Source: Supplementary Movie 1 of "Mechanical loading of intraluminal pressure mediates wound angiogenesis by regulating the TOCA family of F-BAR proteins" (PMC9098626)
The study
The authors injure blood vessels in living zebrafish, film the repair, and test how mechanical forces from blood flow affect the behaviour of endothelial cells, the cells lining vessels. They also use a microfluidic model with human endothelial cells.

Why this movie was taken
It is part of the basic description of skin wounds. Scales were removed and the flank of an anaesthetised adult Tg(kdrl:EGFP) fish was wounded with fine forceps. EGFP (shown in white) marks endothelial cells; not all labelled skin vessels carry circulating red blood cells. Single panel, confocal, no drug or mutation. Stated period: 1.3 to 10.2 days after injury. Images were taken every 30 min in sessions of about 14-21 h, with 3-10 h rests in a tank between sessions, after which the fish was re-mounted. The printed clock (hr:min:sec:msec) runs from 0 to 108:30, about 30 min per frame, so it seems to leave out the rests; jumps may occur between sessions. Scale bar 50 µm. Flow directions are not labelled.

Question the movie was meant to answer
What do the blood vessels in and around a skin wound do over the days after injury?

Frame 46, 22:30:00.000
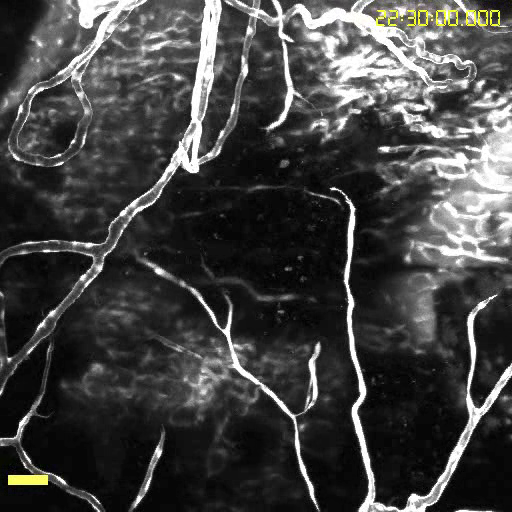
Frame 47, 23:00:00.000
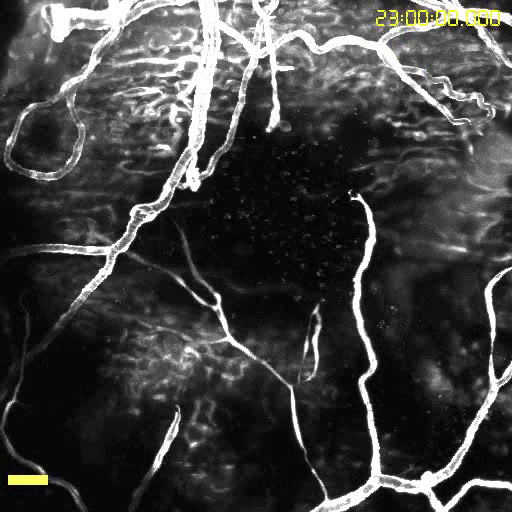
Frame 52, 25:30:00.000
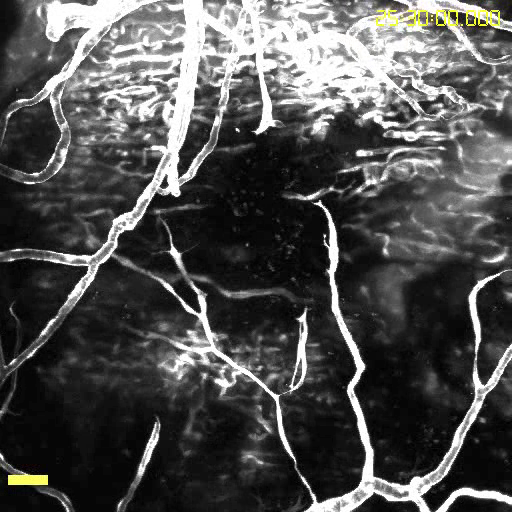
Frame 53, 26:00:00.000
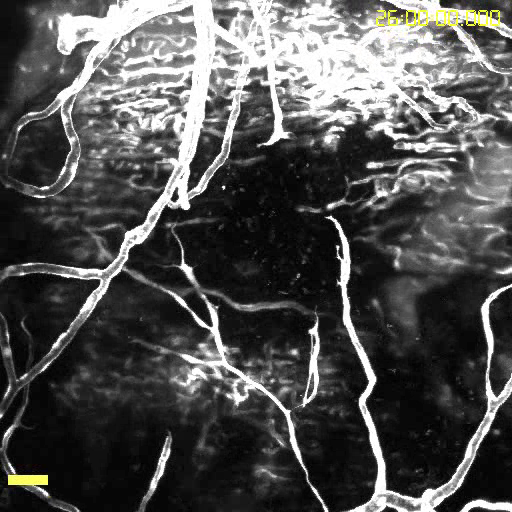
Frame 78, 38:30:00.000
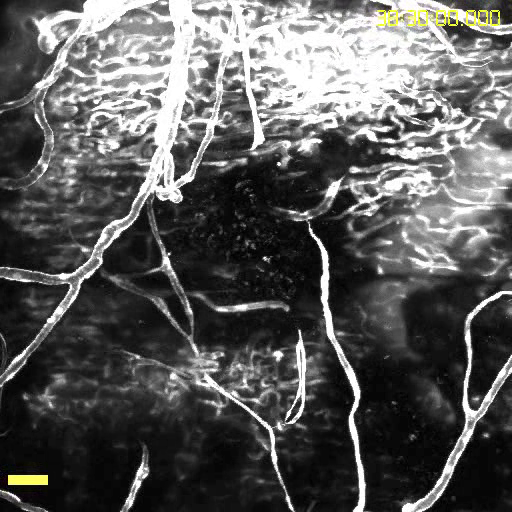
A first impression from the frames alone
Loops back onto the same vessel were removed, while links between different vessels persisted. The hairpin starts and ends on the same sprout. The branch from its base ran beside the parent and met the parent's root. Both later disappeared, as did one of two parallel routes to the repaired vessel. The left bridge, the kept through-route, the long vessel and the stump's join lasted to the end. A branch whose ends lie close together on one vessel should have a small pressure drop and little flow; low-flow segments are known pruning candidates in embryonic vessels. The sample is only one fish and a few branches.

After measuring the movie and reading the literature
Some spare wound vessels withdrew after reconnection
In one healing fish skin wound, a new sprout that seemed to fold back into a thin loop withdrew after the vessel beside it joined a repaired vessel, but another loop survived and some links between vessels were lost, so loop shape alone did not decide which vessels stayed.

The flow explanation cannot be tested here: no flow or pressure was recorded, and no later-stage control movie exists among the four skin movies opened. What can be checked is which vessels were lost.

All 3 named losses are real, but they are 2 independent events. The hairpin began as one sprout. A thin strand ran back from near its tip and closed a loop; the returning limb appears to continue past the base to the parent's root. Hairpin and base branch thus look like one folded sprout, although a crossing is not excluded. The sequence is hidden by a movie fault: frames 104-111 match frame 79 (r=0.974; shown joins 0.65-0.67) and belong before it. Supplementary Fig. 1a follows the corrected order.

The hairpin's trace fell from about 200 µm to 108, then about 40, then none, as its apex parted and two stubs receded; the base branch receded from its root end. This continued within sessions beside a sharp parent, so focus loss does not explain it. The rival route broke during an unfilmed interval.

The proposed rule is not supported. Of 2 loops on one vessel, 1 was lost; the upper-right loop lasted. Of 8 apparent links between vessels, 4 were lost, including the rival route itself, though 3 of those are faint and may be overlap. In Movie 2 small rungs were lost while a larger parallel route stayed to 96 h.

Flow-related pruning is still the leading account, at about even odds. By frame 118 the parent showed a double wall at 2 of 2 sampled points; the hairpin's right limb and base branch showed none at any. Against it, the parent's signal was inconsistent earlier, its upper width did not rise steadily, and the base branch did not thin between frames 103 and 118. More tellingly, the long vessel stayed blind and solid-looking for many sessions and was kept. Immaturity, macrophage-driven resolution and handling stress remain open.

Preferential pruning of low-flow loops is known in larval brain, and regression of wound vessels is known in fish and mouse. The source figure shows the loop come and go without comment; I did not open the main figures as images. What is left as new is one filmed folded sprout that withdrew.

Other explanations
1. Failure to mature or lumenise, whatever the flow (25%). For: no dip at sampled points. Against: the solid-looking long vessel was kept; lumen may be below resolution. Overlaps with low flow.
2. General wound resolution through falling growth signals or macrophages (15%). For: macrophage-dependent regression in zebrafish wounds. Against: adjacent branches had opposite fates; round GFP-positive bodies lie mainly away from the hairpin. Macrophages are not labelled, so untested.
3. Damage or stress from re-mounting and imaging (10%). For: the rival's break and large hairpin changes fall across session breaks (103-112, 140-141). Against: recession also proceeds within sessions.
4. Defocus, bleaching or field shift: rejected for the hairpin, since the parent beside it stays sharp; possible for faint cross-links. The f104-111 splice is real but does not produce the final loss.

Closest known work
Nearest opened: PMC3419171 (passages), larval zebrafish midbrain: 90 of 107 pruned segments lay in internal loops, with low and variable flow. Same: loop-forming new segments lost. Differs: development, with flow measured and manipulated.
PMC6028026 (passages opened): zebrafish and mouse wound vessels regress, macrophage dependent. Same: pruning in wounds. Differs: passages read do not address loop shape or folded sprouts.
Not opened, abstracts only: PMC3795766, a sprout joining a perfused tube precedes loss of one branch; PMC4401649, PMC4401640, cellular steps of regression.
Noishiki 2019, cited by the source, not opened; said from memory to report normalisation by regression in adult fish skin.
Left as new: only a single filmed example of a sprout apparently folding onto its own shaft and later withdrawing, in an adult skin wound.

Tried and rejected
Base branch vanishing at f104 and returning at f112: spliced frames. Self-loop versus cross-link rule: 1 of 2 loops lost, 4 of 8 apparent links lost, so not supported. Absence of flow as sufficient for loss: opposed by the kept blind long vessel. Defocus: rejected for the hairpin within sessions. Point-profile widths: kept as rough only, since some left-limb and parent profiles were misplaced or saturated. Length at f112 and f118: under-segmented.

